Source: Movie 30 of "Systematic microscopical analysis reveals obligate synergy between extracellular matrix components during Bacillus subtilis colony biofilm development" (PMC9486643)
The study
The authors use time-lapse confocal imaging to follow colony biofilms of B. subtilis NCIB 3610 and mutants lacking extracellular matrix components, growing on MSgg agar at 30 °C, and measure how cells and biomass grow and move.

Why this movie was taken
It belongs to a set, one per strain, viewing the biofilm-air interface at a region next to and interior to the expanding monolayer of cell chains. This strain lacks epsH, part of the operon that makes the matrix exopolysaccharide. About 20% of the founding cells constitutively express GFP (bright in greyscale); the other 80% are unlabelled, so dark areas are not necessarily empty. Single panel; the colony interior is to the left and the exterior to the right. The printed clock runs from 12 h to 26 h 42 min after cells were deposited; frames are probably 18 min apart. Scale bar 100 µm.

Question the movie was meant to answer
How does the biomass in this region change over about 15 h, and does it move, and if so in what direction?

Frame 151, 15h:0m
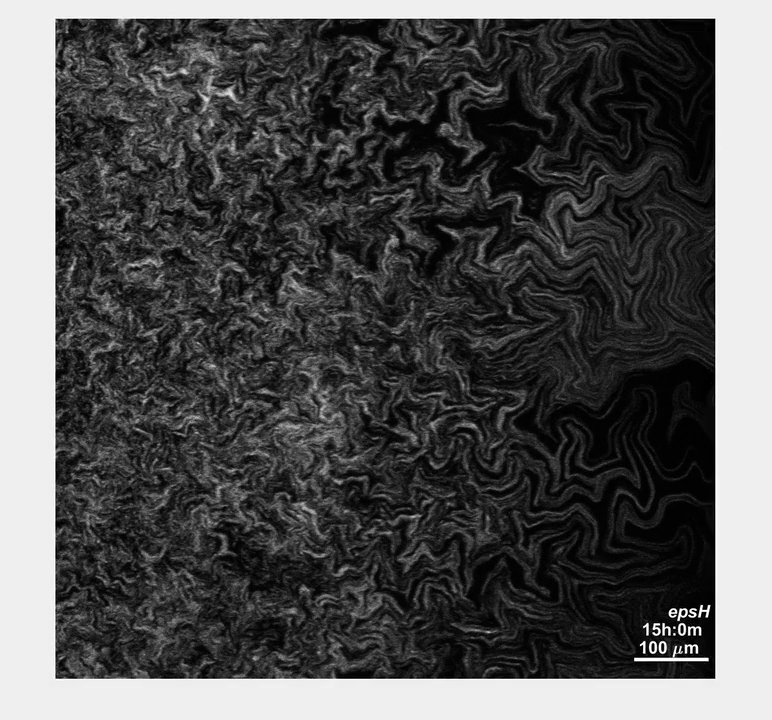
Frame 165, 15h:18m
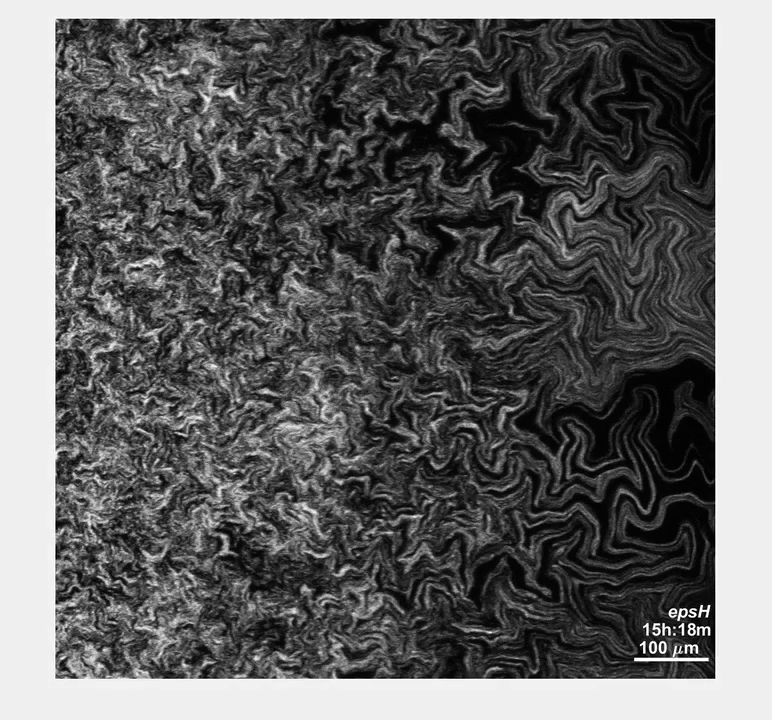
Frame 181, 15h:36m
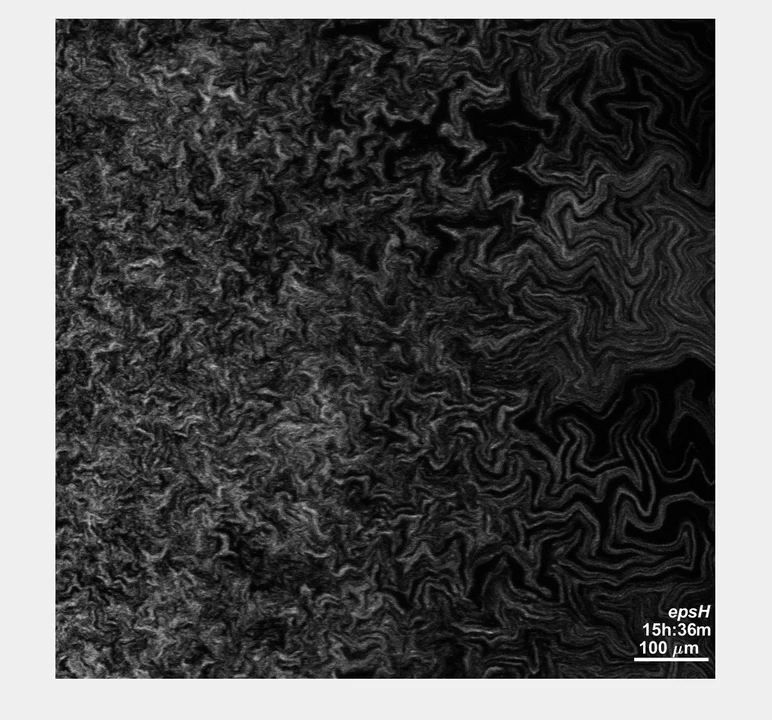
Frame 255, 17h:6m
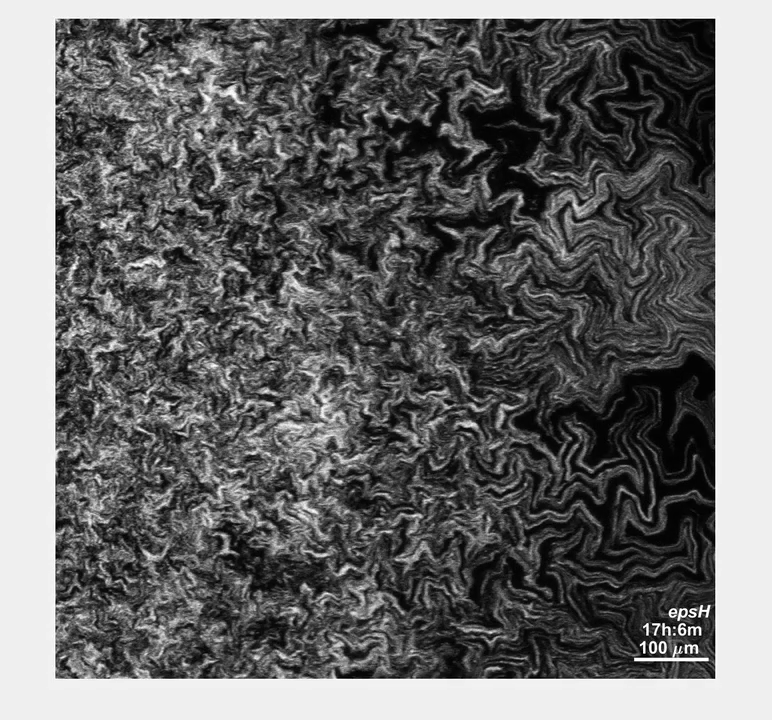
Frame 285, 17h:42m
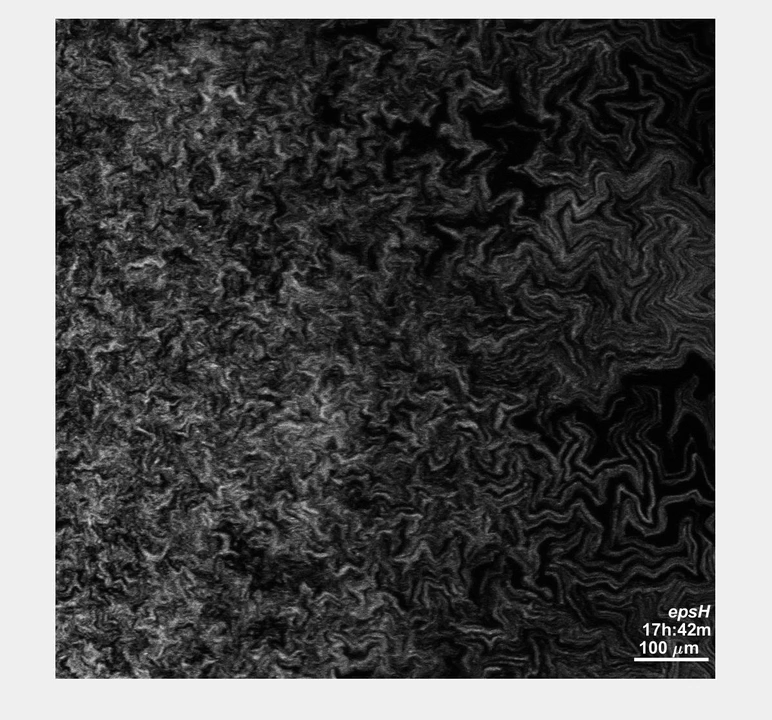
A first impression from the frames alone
Chains keep crimping for hours after outward spread has ended. Frames: loops that were smooth at 12-15 h become hairpins, then zigzags, while the same loops stay almost in place after about 17 h. The notes measured the distance over which outer chains keep their direction falling from about 17 µm at 15 h to about 6 µm at 25 h. Established: joined, growing chains buckle when they are confined. Inference: growth is decoupled from expansion, and added length is stored in successively finer buckles without exopolysaccharide. This bears directly on the movie's question, because a stationary region need not be one that has stopped growing.

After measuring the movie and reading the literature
Stationary bacterial chains keep lengthening into finer crimps
In one of two movies of a Bacillus subtilis colony lacking exopolysaccharide, chains of cells in the outer part of the view kept lengthening and crumpling for hours after that patch had stopped spreading, as seen in flattened image stacks.

What could not be tested comes first. The images are maximum projections, so true 3D chain length is unknown; there is no division reporter; wild type was not opened; and in the second epsH movie, from the agar side, traced lines hardly lengthened (0.1-0.8% per 3 h) although the texture became finer.

Chains of B. subtilis stay joined as they divide, so a chain held in place must bend to make room for new length. The first reader proposed that this continues for hours in an epsH colony after movement has stopped. In this movie the observation holds. Smooth loops at 12-15 h become hairpins, then the straight legs turn zigzag while the larger folds stay put. The distance over which chains keep direction falls from 16 to 5 µm in the outer third, but an overlaid layer gives the same drop, so lines had to be followed.

At least 38 of 43 ridges traced from 17.1 to 21.6 h lengthened by 2.5% or more. With a better tracer the median gain per 3 h was 16% from 13.2 h, 9% from 17.1 h, 8% from 19.2 h and 5% from 21.3 h. From 23.4 h it was 4%, which overlaps the overlay control and is not secure. Noise alone gave zero. The edge of one bundle first straightened, from about 1.1 to 1.03 by 17 h, then crimped to 1.30 by 26 h. The patch spread by about 3% early, not at all from 17.1 to 21.6 h, and shrank by 0.6% by 24.9 h, so shrinkage cannot account for the crimping.

Growth of held chains is the likeliest source, but that is inference; slippage and chains moving between planes are not excluded. The colony edge is out of view, so only this patch stopped. Loss of exopolysaccharide is not shown to be the cause: tapA tasA and tasA movies also lengthened at 17-20 h, then stopped, and two bslA movies could not be tested. In none of these was patch area measured.

The paper reports mutant tissue that thickens without coordinated translation, and wild-type chains that pile up once restricted. Figs 6 and 7 and the supplement legends do not plot crimping. Growth-driven buckling and folding of such chains is known (PMC6533293). What remains new is small: in one field, measured lengthening at constant patch area, with finer buckles on older folds.

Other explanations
(a) Another layer appears in the maximum projection: reproduces the texture drop (4.4 µm) and +2.3% contour, so it can explain the texture metric and the late (23.4 h) window; it does not explain the followed edge or +8-9% at 17-22 h. About 15%.
(b) Shrinkage compressing chains of fixed length: patch area changed by 0 to -0.6%, too little. About 3%.
(c) Slippage of chain into the traced spans, or tilting of chains between planes: not excluded; opposed by lengthening in at least 38 of 43 traces. About 12%.
(d) Tracer, flicker or focus artefact: static plus noise gives 0%. About 5%.
Against the favoured reading: in agar-side epsH the orientation length fell from 18.1 to 6.3 µm with traced lengthening of only 0.1-0.8% per 3 h. Finer texture can arise without measurable lengthening.

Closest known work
PMC6533293 (opened in passages) is the nearest: chaining B. subtilis buckles locally under friction with agar above a critical length, extended arms rebuckle, and the biofilm folds. Same: growth-driven buckling and repeated folding of chains on agar. Different, left as new: a measured contour gain in one patch at constant patch area, 17-24 h, in a matrix mutant. I read passages only, so a similar case elsewhere in it is not excluded.
PMC9486643 (source, opened in part): reports absence of translation, not lengthening.
Abstract seen only: PMC4403855 (van Gogh bundle loops at the migrating edge); PMC8157956 (hierarchical fractal wrinkling of Vibrio pellicles); PMC13506060 (chains lengthen and buckle in a liquid crystal).

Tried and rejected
Dense optical flow returned no numbers; replaced by window tracking. Edge contour before 15 h depends on threshold. The first tracer rounded end points and so forced an end-to-end ratio of 1.0; redone at subpixel precision. Orientation length was rejected as proof because an overlay mimics it and because it falls in the agar-side epsH movie without lengthening. Exopolysaccharide specificity rejected. Shrinkage rejected in the main movie. Lengthening after 24 h is not claimed from traces; only one bundle edge supports it.

